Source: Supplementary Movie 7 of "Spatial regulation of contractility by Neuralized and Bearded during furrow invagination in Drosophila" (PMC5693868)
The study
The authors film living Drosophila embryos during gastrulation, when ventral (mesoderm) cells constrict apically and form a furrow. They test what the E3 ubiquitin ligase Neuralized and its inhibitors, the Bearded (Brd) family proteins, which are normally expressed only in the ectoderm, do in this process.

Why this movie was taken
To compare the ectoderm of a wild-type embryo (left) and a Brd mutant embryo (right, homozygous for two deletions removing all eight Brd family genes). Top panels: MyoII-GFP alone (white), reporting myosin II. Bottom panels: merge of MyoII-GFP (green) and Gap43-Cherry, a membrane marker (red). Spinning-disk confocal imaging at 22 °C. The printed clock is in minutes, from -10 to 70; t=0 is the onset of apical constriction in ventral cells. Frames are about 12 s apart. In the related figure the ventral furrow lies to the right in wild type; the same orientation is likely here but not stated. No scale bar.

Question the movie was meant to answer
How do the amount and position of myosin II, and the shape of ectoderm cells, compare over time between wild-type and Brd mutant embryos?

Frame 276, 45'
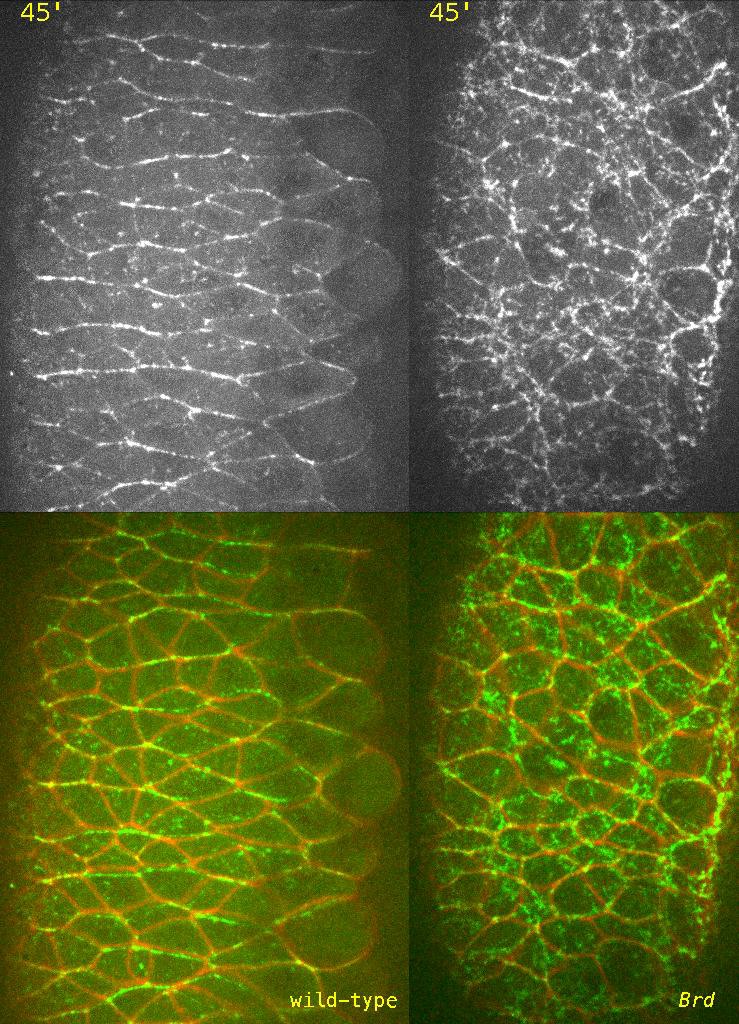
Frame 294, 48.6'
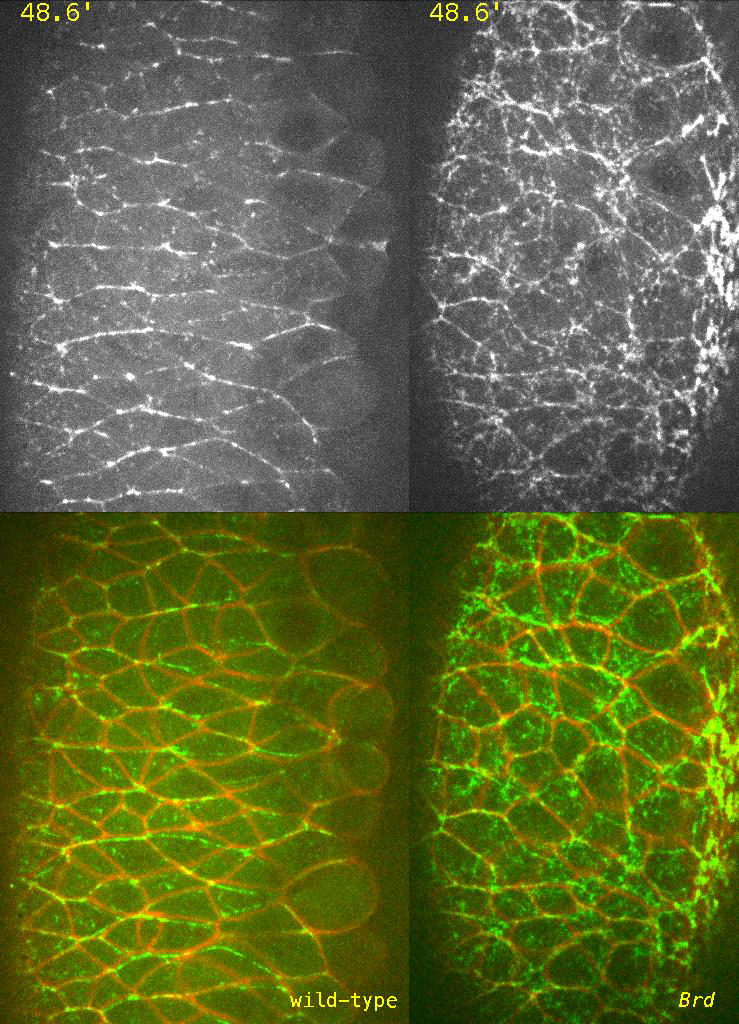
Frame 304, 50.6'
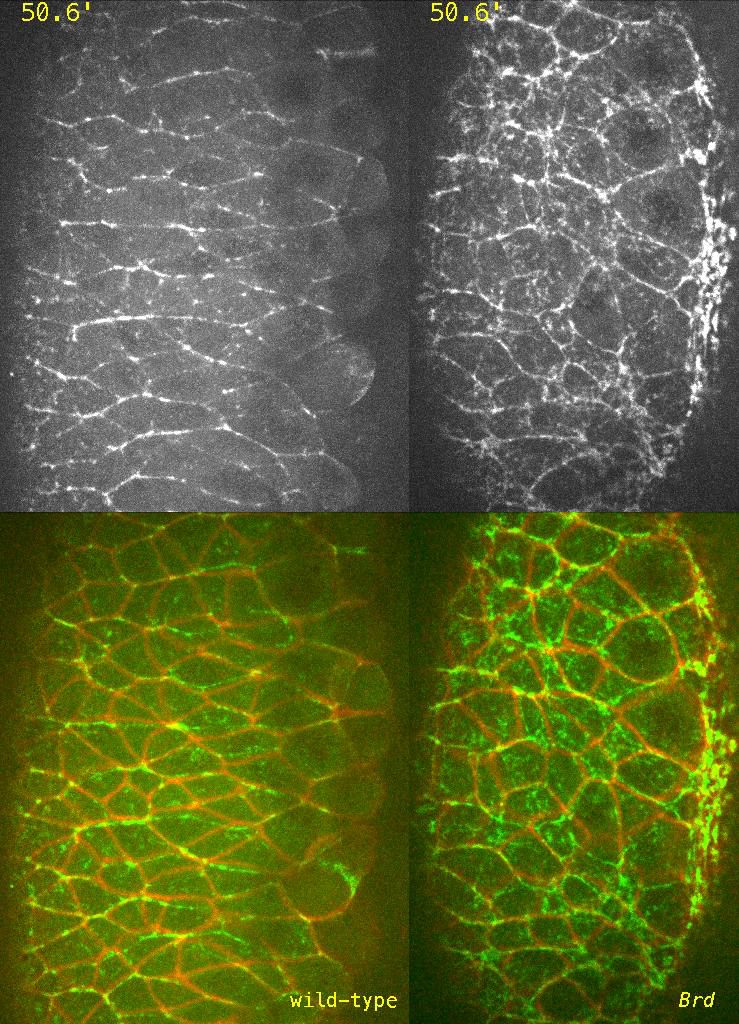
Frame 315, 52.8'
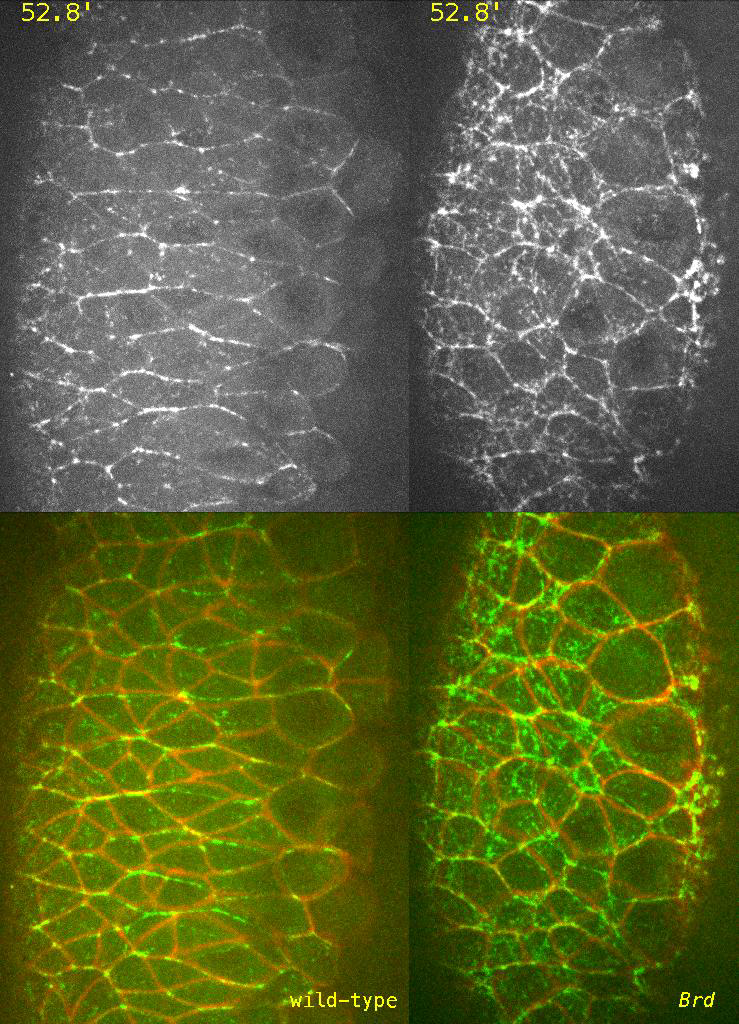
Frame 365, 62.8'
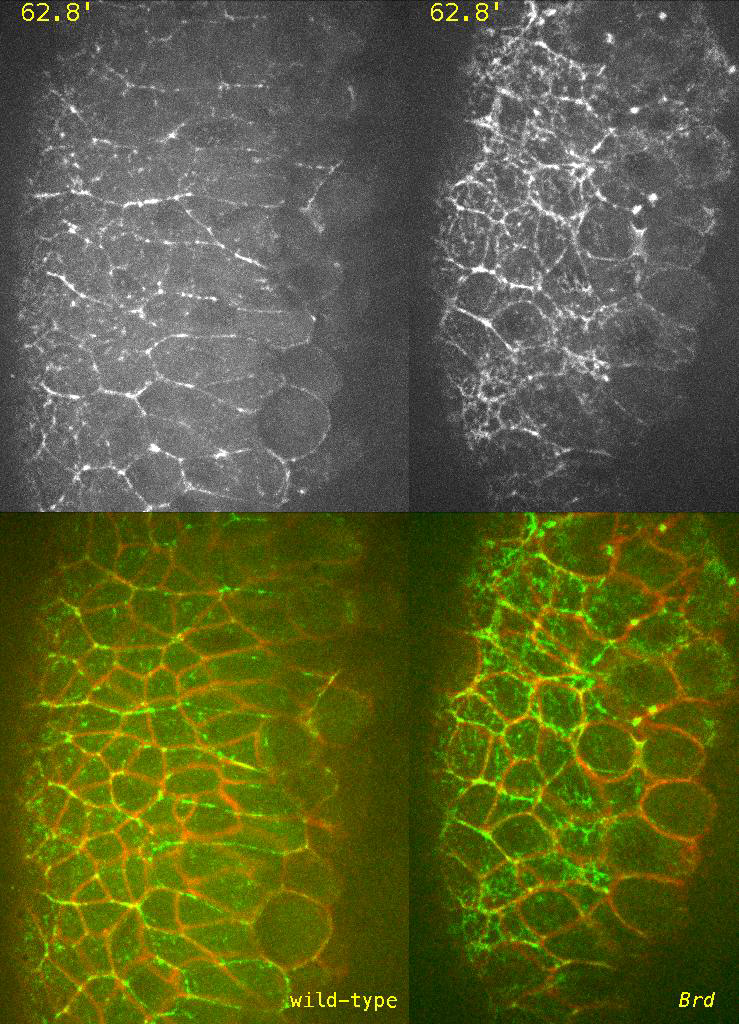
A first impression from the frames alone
The zone of large, myosin-poor dividing cells looks broad in the mutant, raising the possibility of expanded mesectoderm fate. Frames: wild type has a narrow ventral row or two of rounded, dividing, cable-poor cells, while the mutant has very large round cells that in places extend further into the ectoderm, with small myosin-rich apices beside them. Established: Neuralized promotes Delta endocytosis and Notch signalling, and Notch helps specify the mesectoderm line; Brd proteins restrict this signalling. Inference: loss of Brd may change cell fate as well as raise contractility, producing extra mesectoderm-like cells that stay weakly contractile and divide on their own schedule. The mosaic of strong and weak apices could then come partly from fate. Viewing angle and unfolding could also widen the visible zone.

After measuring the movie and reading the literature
Large low-myosin mutant cells are dividing
In one Brd mutant fly embryo, 4 of 4 followed large cells beside the former furrow first had patchy apical myosin and then lost it as they rounded for an apparent division, so their dimness need not mean an altered cell fate, which this movie cannot test.

What cannot be tested comes first: the movie has no fate marker, no chromatin marker, and only one Brd embryo filmed to 70 min. Whether Brd loss makes extra mesectoderm, a Notch-dependent fate, stays open.

What can be tested is whether the large, dim mutant cells are a stable weak population. They are not, in the 4 of 4 cells that I followed. At 45-47.5 min each showed the patchy medial myosin of its contractile neighbours (SD 12-17). They then enlarged and lost the texture, to about 5-6 in three cells and 7.6 in the fourth, whose later record was cut off. The other Brd cells kept theirs (13-16). Bands like cytokinetic rings lie at the positions of at least three of the four at 58-61 min. By 66 min cells in the upper part of the zone were textured again (14-22), but I did not trace daughters. The simplest reading is a mitosis.

Some measurements fit this less well. Median myosin in these cells scarcely changes, so organisation, not amount, is lost. Texture also dips at moments before rounding, the nuclear shadow does not fade cleanly in one cell, and a small wild-type cell that did not enlarge lost texture too. Focus may contribute.

Is the zone broader? At frame 320 it is one file. Counting ventral cells above 2,400 px2 over seven frames, with cut-offs chosen afterwards, gives 39 in the mutant and 36 in wild type. But the last three frames give 19 against 12, large cells are a higher share of mutant cells in every frame, and at 66-70 min a patch at the bottom is two to three large cells wide. Unfolding turns this strip towards the viewer while the wild-type midline curves away, so width cannot be compared fairly. The other Brd embryo shows about one file but stops at 47-50 min, too early to decide.

I put mitosis of the ventral-most file, on an unfolding surface, at about 70%, and added mesectoderm at about 12%. Unfolding, stretch by neighbours and other mitotic domains are untested contributors.

The source figures that I viewed, 5 to 7, stop before or at the start of this stage; Supplementary Fig. 8 was not viewed as an image. The nearest paper opened describes a single round of oriented mesectoderm divisions in wild type. What remains new is small: ectopic medial myosin texture disappears during rounding in four cells of one Brd embryo. A sim reporter with a histone marker would settle the fate question.

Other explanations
1. Expanded mesectoderm fate by excess Neur/Delta/Notch: about 12%. For: Neur-dependent Delta endocytosis is required for Notch activation and mesectoderm specification; ventral large cells 19 vs 12 in the last three frames; bottom patch 2-3 wide. Against: one file at frame 320; 39 vs 36 over all seven frames; the cells had contractile texture earlier, which argues against stable weak contractility but not against the fate itself.
2. Viewing angle/unfolding: contributes to apparent width; WT midline curves out of focus so WT width is underestimated. Does not alone explain tracked growth and division. Not testable here.
3. Passive stretch by contractile neighbours: may contribute to the 1.2-fold size; untested.
4. Focus: a bulging apex leaving the myosin plane. Methods describe maximum z-projection for MyoII quantification; whether this panel is a projection is not stated. Not excluded for texture loss.
5. Another mitotic domain for the bottom patch: possible, untested; a rounded cell also appears at the far lateral edge at 65-67'.

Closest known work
Nearest: PMC12951602 (opened, passages): mesectoderm cells meet at the midline and undergo a single round of oriented divisions; dividing cells round up. Same: the wild-type behaviour. Differs: no Brd loss. Left as new: only the loss of ectopic medial myosin texture during rounding in 4 cells of one Brd embryo.
PMC5693868 (source, opened): Brd loss raises medial MyoII; Neur/Delta/Notch and mesectoderm. Differs: no division or fate analysis in Brd in the passages read.
PMC9183233 (opened, passages): Notch-responsive transcription in mesectoderm at gastrulation; its references include Morel & Schweisguth on a single row of sim-expressing cells. Differs: no Brd loss.
Leads from memory, not opened: 2006 Developmental Cell papers (Bardin & Schweisguth; De Renzis et al.) may have scored sim in Brd-deficient embryos.

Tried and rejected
Whole-panel watershed as a measure of zone width: the rim and out-of-focus midline segment poorly. Label propagation past division drops daughters, so recovery was read from fresh segmentations, not lineages. WT label 119 followed a small neighbour, so it is no example of rounding, but its texture loss is reported. Movie 10 rows could not be counted. Searches for sim in Brd mutants returned no open paper reporting it.

